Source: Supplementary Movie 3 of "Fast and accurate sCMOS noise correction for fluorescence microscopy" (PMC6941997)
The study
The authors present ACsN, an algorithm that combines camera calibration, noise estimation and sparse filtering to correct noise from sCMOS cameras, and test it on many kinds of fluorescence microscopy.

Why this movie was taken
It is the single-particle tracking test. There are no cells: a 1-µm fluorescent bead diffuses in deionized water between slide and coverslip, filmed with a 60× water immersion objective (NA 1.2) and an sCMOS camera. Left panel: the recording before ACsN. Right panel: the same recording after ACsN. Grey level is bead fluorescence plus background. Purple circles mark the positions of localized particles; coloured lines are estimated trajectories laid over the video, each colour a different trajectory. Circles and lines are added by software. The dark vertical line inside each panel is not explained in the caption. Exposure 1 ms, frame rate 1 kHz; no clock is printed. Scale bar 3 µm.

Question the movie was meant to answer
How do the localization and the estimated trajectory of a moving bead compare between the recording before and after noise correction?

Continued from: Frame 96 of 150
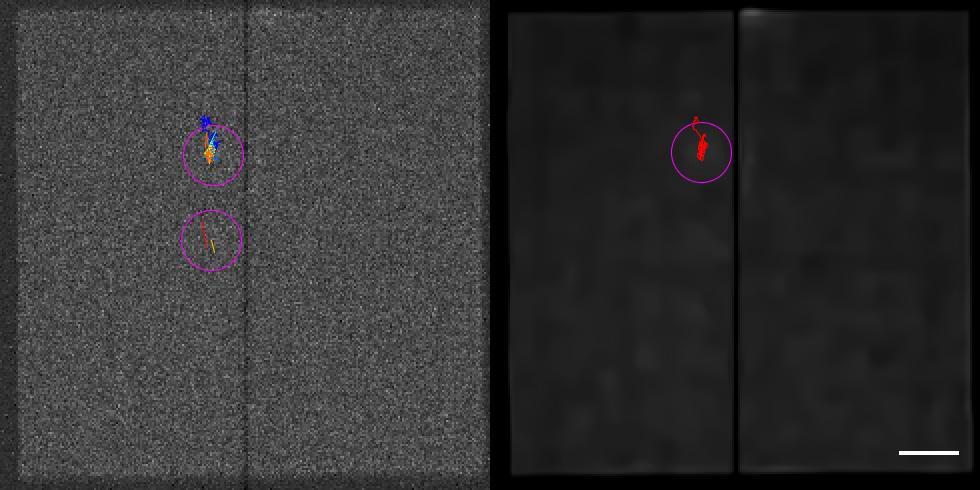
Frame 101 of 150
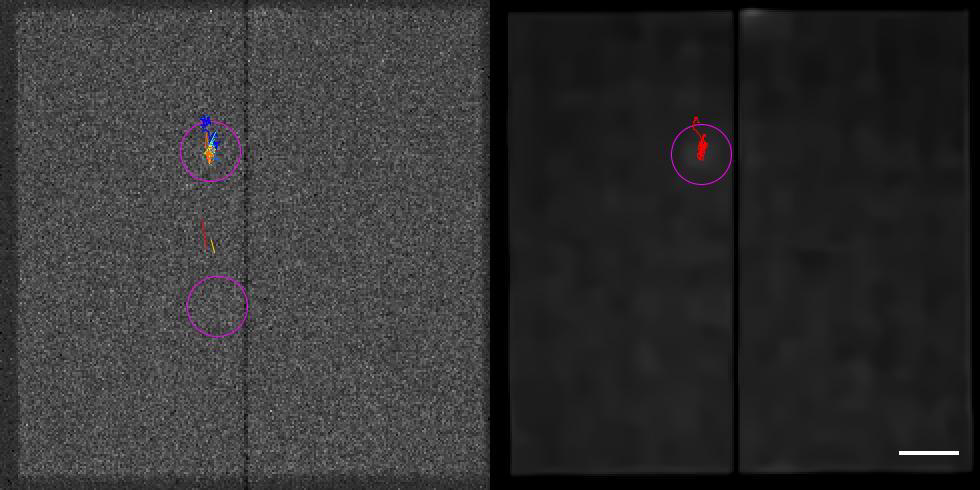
The bead jiggles about one spot as water molecules strike it, its random steps largely cancelling. After correction it rises about 0.2 µm by frame 98, then descends to end only about 0.1 µm below its start, close to the 0.1 µm expected for 5 ms of free diffusion. The individual excursions still exceed theory, so localization error probably contributes.

Before correction, the bead seems to swing about 0.4 µm away from the dark line and back, then leap upward and partly return. Most of the sideways swing is absent after correction, pointing to camera noise, and the net move even has the opposite sign. Detection is unbroken as the glow becomes slightly clearer.

The detection below lasts one more frame, about 0.6 µm away, and these two positions match the ends of the shorter isolated segment. That segment was therefore probably drawn from them: two noise marks, close enough in successive frames to be linked into a false track. A new detection about 7.7 µm below the bead also lacks a corrected counterpart. All three lie in the same column beside the dark line, which confines noise marks and so makes such chance links likelier.

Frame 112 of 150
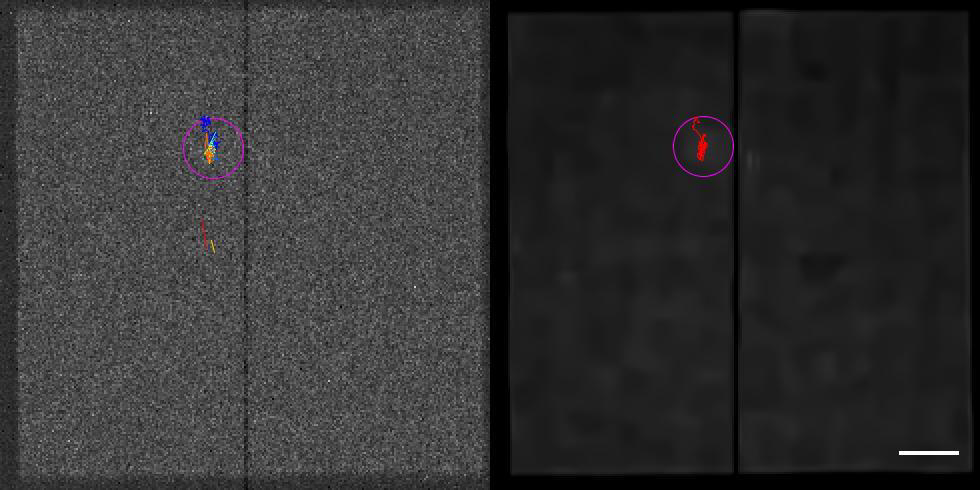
The bead shifts back up its track about 0.4 µm after correction, where free diffusion predicts only about 0.15 µm in 11 ms. The rise is uneven, with a dip back at frame 104; about half of it comes after frame 108. The uncorrected frames, which are independent of one another, end within about 0.1 µm of the same place, so some of this is probably real displacement, through a longer frame interval or a local flow. However, the bead's glow is fading at the end, just when the corrected bead climbs fastest, so error could inflate it.

Before correction, the position swings sideways by up to about 0.35 µm, then leaps up about 0.5 µm between frames 108 and 110 and partly returns. Little of this survives correction, which points to camera noise.

An uncorrected detection nearly 14 µm from the bead, across the dark line, appears at frame 103 and is gone the next frame. It lies far outside the two columns beside the line, so it is the exception, probably plain noise. The edge source nearly vanishes over frames 98–110, before the bead dims, and the background stays steady, so separate changes of focus fit better than a shared illumination dip.

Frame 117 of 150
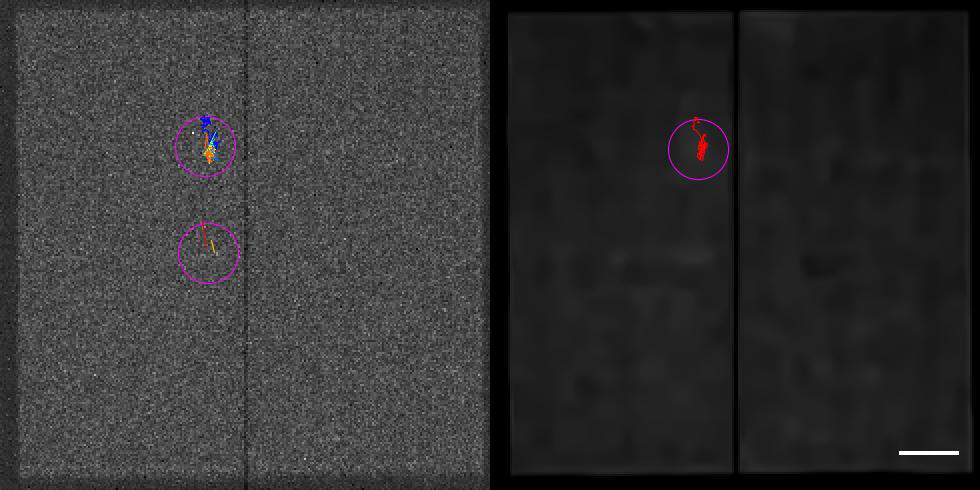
The bead's net shift is about 0.3 µm, away from the dark line and slightly down, while free diffusion predicts about 0.1 µm in 5 ms. After correction, it moves at frame 113, nearly holds its position, then makes most of the remaining sideways move at frame 116. The marked bead scarcely stands out from the residual background, so these steps may be largely localization error.

Before correction, the bead seems to drop about 0.8 µm in one frame and spring back in the next, then goes unmarked at frame 115. The corrected drop is only about 0.1 µm, so camera noise probably supplied most of that leap. Both recordings do share the sideways shift, ending about 0.2 µm apart.

An uncorrected detection reappears about 5 µm below, beside the isolated segments. A faint, elongated patch overlaps it after correction but is not marked. It is another mark in the column beside the dark line, so the repeat visit is better explained by the detector's response to the line, with noise shared by both recordings supplying the patch, than by a defocused bead.

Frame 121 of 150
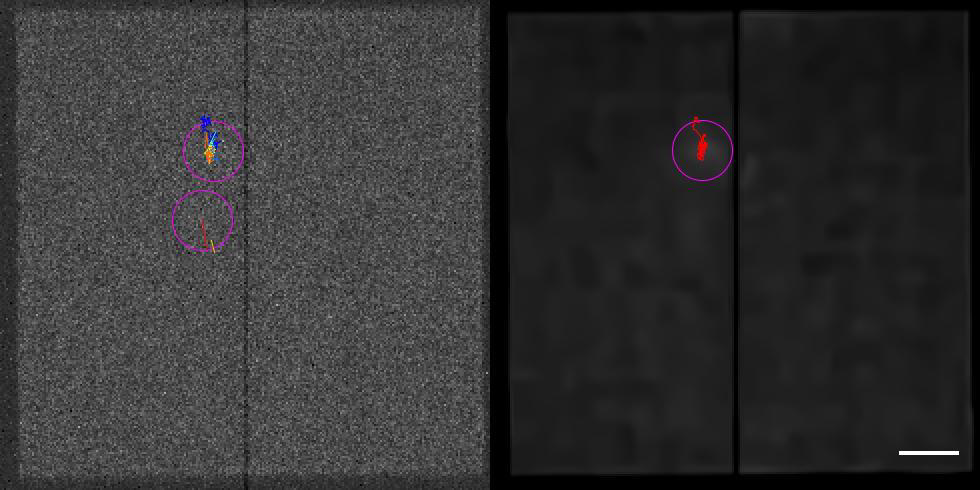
The bead keeps jiggling, and its recent move away from the dark line is partly reversed. After correction, it pops up about 0.2 µm at frame 118 and returns at once, then shifts about 0.2 µm toward the line, against just under 0.1 µm expected for 4 ms of diffusion. The immediate bounce-back points to localization error, while the later shift could be partly real. The bead's glow is clearer by the end, so the final position is better supported.

Before correction, the same pop is a roughly 0.7 µm leap and return, as expected if camera noise adds to error from shared photons. The endpoints nevertheless agree within about 0.1 µm.

The detection 5 µm below vanishes immediately. Another appears about 3.5 µm below at frame 121, unmarked after correction. The two marks lie 1.7 µm apart, too far for one diffusing bead in 4 ms, but both sit beside the dark line, as expected if the line favours noise anywhere along that column. The new mark sits at the upper end of the longer segment, which was probably drawn from it.

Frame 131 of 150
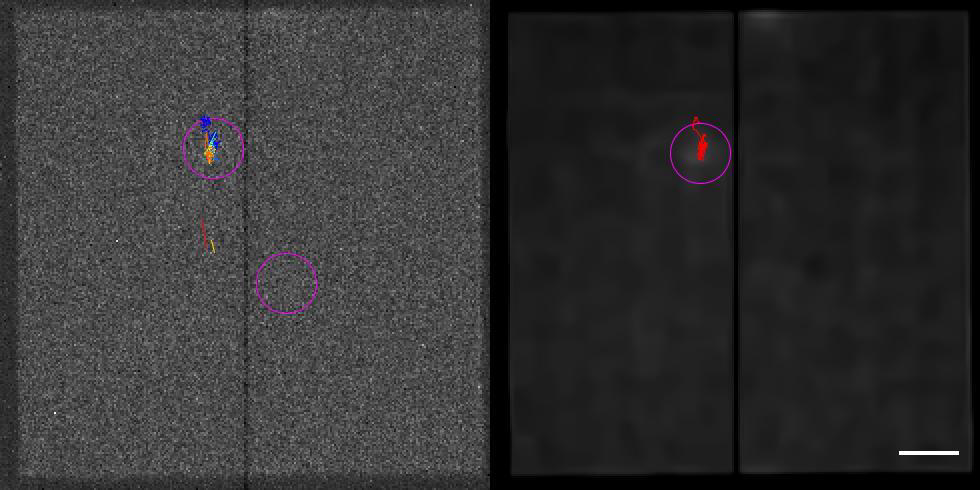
The bead makes a modest random excursion and partly returns, the least anomalous motion in some time. After correction it sinks by about 0.35 µm through frame 129, with a partial rebound around frame 127, then climbs back about 0.2 µm. It ends just under 0.2 µm from its start, close to the roughly 0.13 µm expected for 10 ms of free diffusion, though its glow is faint enough for localization error to contribute.

Before correction, the bead zigzags vertically, including a rise of nearly 0.5 µm at the end, and swings about 0.3 µm away from the dark line and back. The sideways swing is only about half as large after correction, so camera noise probably exaggerates shared displacement or error. The endpoints now differ by about 0.3 µm.

The false detection below the bead shifts 1.4 µm in one frame, landing at frame 122 on the lower end of the longer isolated segment. Two unrelated noise marks in successive frames were therefore probably linked into that false track. Another detection, about 7.5 µm away across the line, has no corrected counterpart and falls in the mirror column there.

The edge source returns from near invisibility to a visible spot while the bead does not clearly brighten, weakening a shared illumination change and favouring separate changes in focus.

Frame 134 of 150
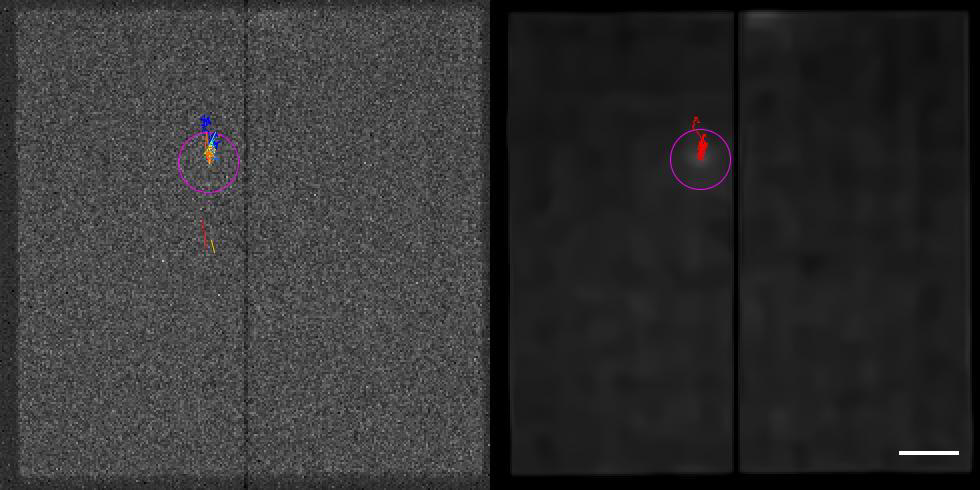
The bead is still being jostled by water molecules and moves back down its track, on a signal that becomes somewhat clearer. After correction it shifts slightly sideways and back, then steps down about 0.1 µm and a further 0.2 µm, ending about 0.3 µm lower, where free diffusion predicts about 0.07 µm in 3 ms. This more than undoes the climb in my last note, so that climb was probably partly localization error. The two downward steps share a direction and the glow is clearer by the end, so some real displacement remains plausible.

Before correction, the descent is about 0.7 µm, most of it in the final frame, with a sideways move of about 0.3 µm away from the dark line that has no lasting corrected counterpart. Camera noise probably supplies much of both. The positions nevertheless converge, from about 0.3 µm apart to under 0.2 µm.

The detection across the line disappears within one frame, as expected for noise.

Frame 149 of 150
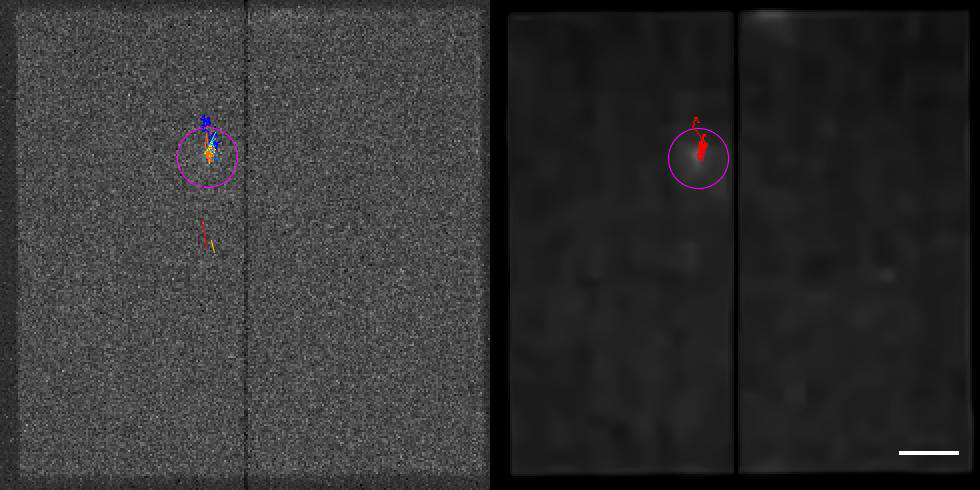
The bead makes another excursion up its track and returns, as random motion without net drift would produce, on a signal clearer than before. After correction it rises about 0.35 µm by frame 141, where diffusion predicts about 0.1 µm in 7 ms, then falls back by frame 147. It ends only about 0.1 µm from its start, within the roughly 0.16 µm expected for 15 ms, so steady flow again fits poorly.

Before correction, the same rise and a sideways shift toward the dark line and back appear, slightly larger. Because both recordings share them, real motion or shared photon noise is likelier than camera noise alone. The final positions agree within about 0.1 µm, and no false detections are marked in the sampled frames, so a clearer bead narrows the benefit of correction.

A small, unmarked spot about 11 µm away appears after correction in the last frame, probably residual noise. The movie supports better track continuity, but with no known true path, accuracy remains untested.

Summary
A 1-µm bead in water is pushed by molecular collisions while viscous drag erases its momentum almost at once, so a free bead should wander about 30 nm per axis per millisecond. Taking each frame as 1 ms, this bead moved about 1 µm down its track between roughly 19 and 30 ms. It then jiggled up and down within about 1 µm, with excursions upward near 50 ms, downward near 70 ms and upward again near 140 ms. Its net displacement after correction is about 1.8 µm in 148 ms, where free diffusion predicts about 0.5 µm. Repeated reversals argue against steady flow but do not explain this excess. The bead's fluorescence halved by about 70 ms, fell to under a third by 76 ms, stayed weak through much of the middle and recovered by the end. The background stayed steady, so a shared illumination dip is not supported. During the faint period, localization error probably supplied many of the apparent steps. A second source at the field edge brightened and dimmed, often out of step with the bead.

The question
The movie answers this largely. The two recordings place the bead a median of about 0.11 µm apart, but up to about 0.75 µm when it is faint. Before correction, the bead is missed in nine frames (74, 76, 83, 84, 89, 91, 94, 95, 115), 20 false detections appear, and its steps are more than twice as large. These steps tend to reverse at once, the signature of independent localization error. After correction, the bead alone is marked in every frame, on one track rather than several fragments. Correction therefore improves continuity and reduces false detections and scatter. Two limits remain. Corrected noise stays alike over several frames while uncorrected noise does not, so correction appears to pool neighbouring frames, and a smooth corrected path is not independent proof of motion. No true path is known, so accuracy is not shown.

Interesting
There is no biology here, but these points matter for tracking particles in cells.

First, the dark line probably shapes the tracks. Of the 20 false detections, 19 fall in two narrow columns about 2 µm to either side of it, where a blob filter as wide as the marks would respond to the line itself. The bead lies in one of these columns, and its glow strays farther sideways than its marks. Re-estimating its position with the line filled in roughly doubles its sideways spread and makes its motion nearly equal along both axes. So the elongated track is probably mostly a detection bias that correction leaves in place, not local flow. Confidence is fairly high, although the software's filter is not stated. Masking the line and tracking again would test it.

Second, the bead outruns theory even in the uncorrected recording, so smoothing is not the cause. In the paper's biplane movie, a bright bead stated to be filmed at 1 kHz also spreads about five times faster than a 1-µm bead should. That points to something shared, such as frame interval, scale, bead size or flow; I cannot tell which. Frame timestamps and a stuck bead as reference would help.

Third, the bead fades faster than theoretical axial diffusion should allow. If it also moves several-fold faster than theory along the optical axis, focus could explain this; confidence is moderate. Three-dimensional tracking alongside a fixed reference bead would test it.

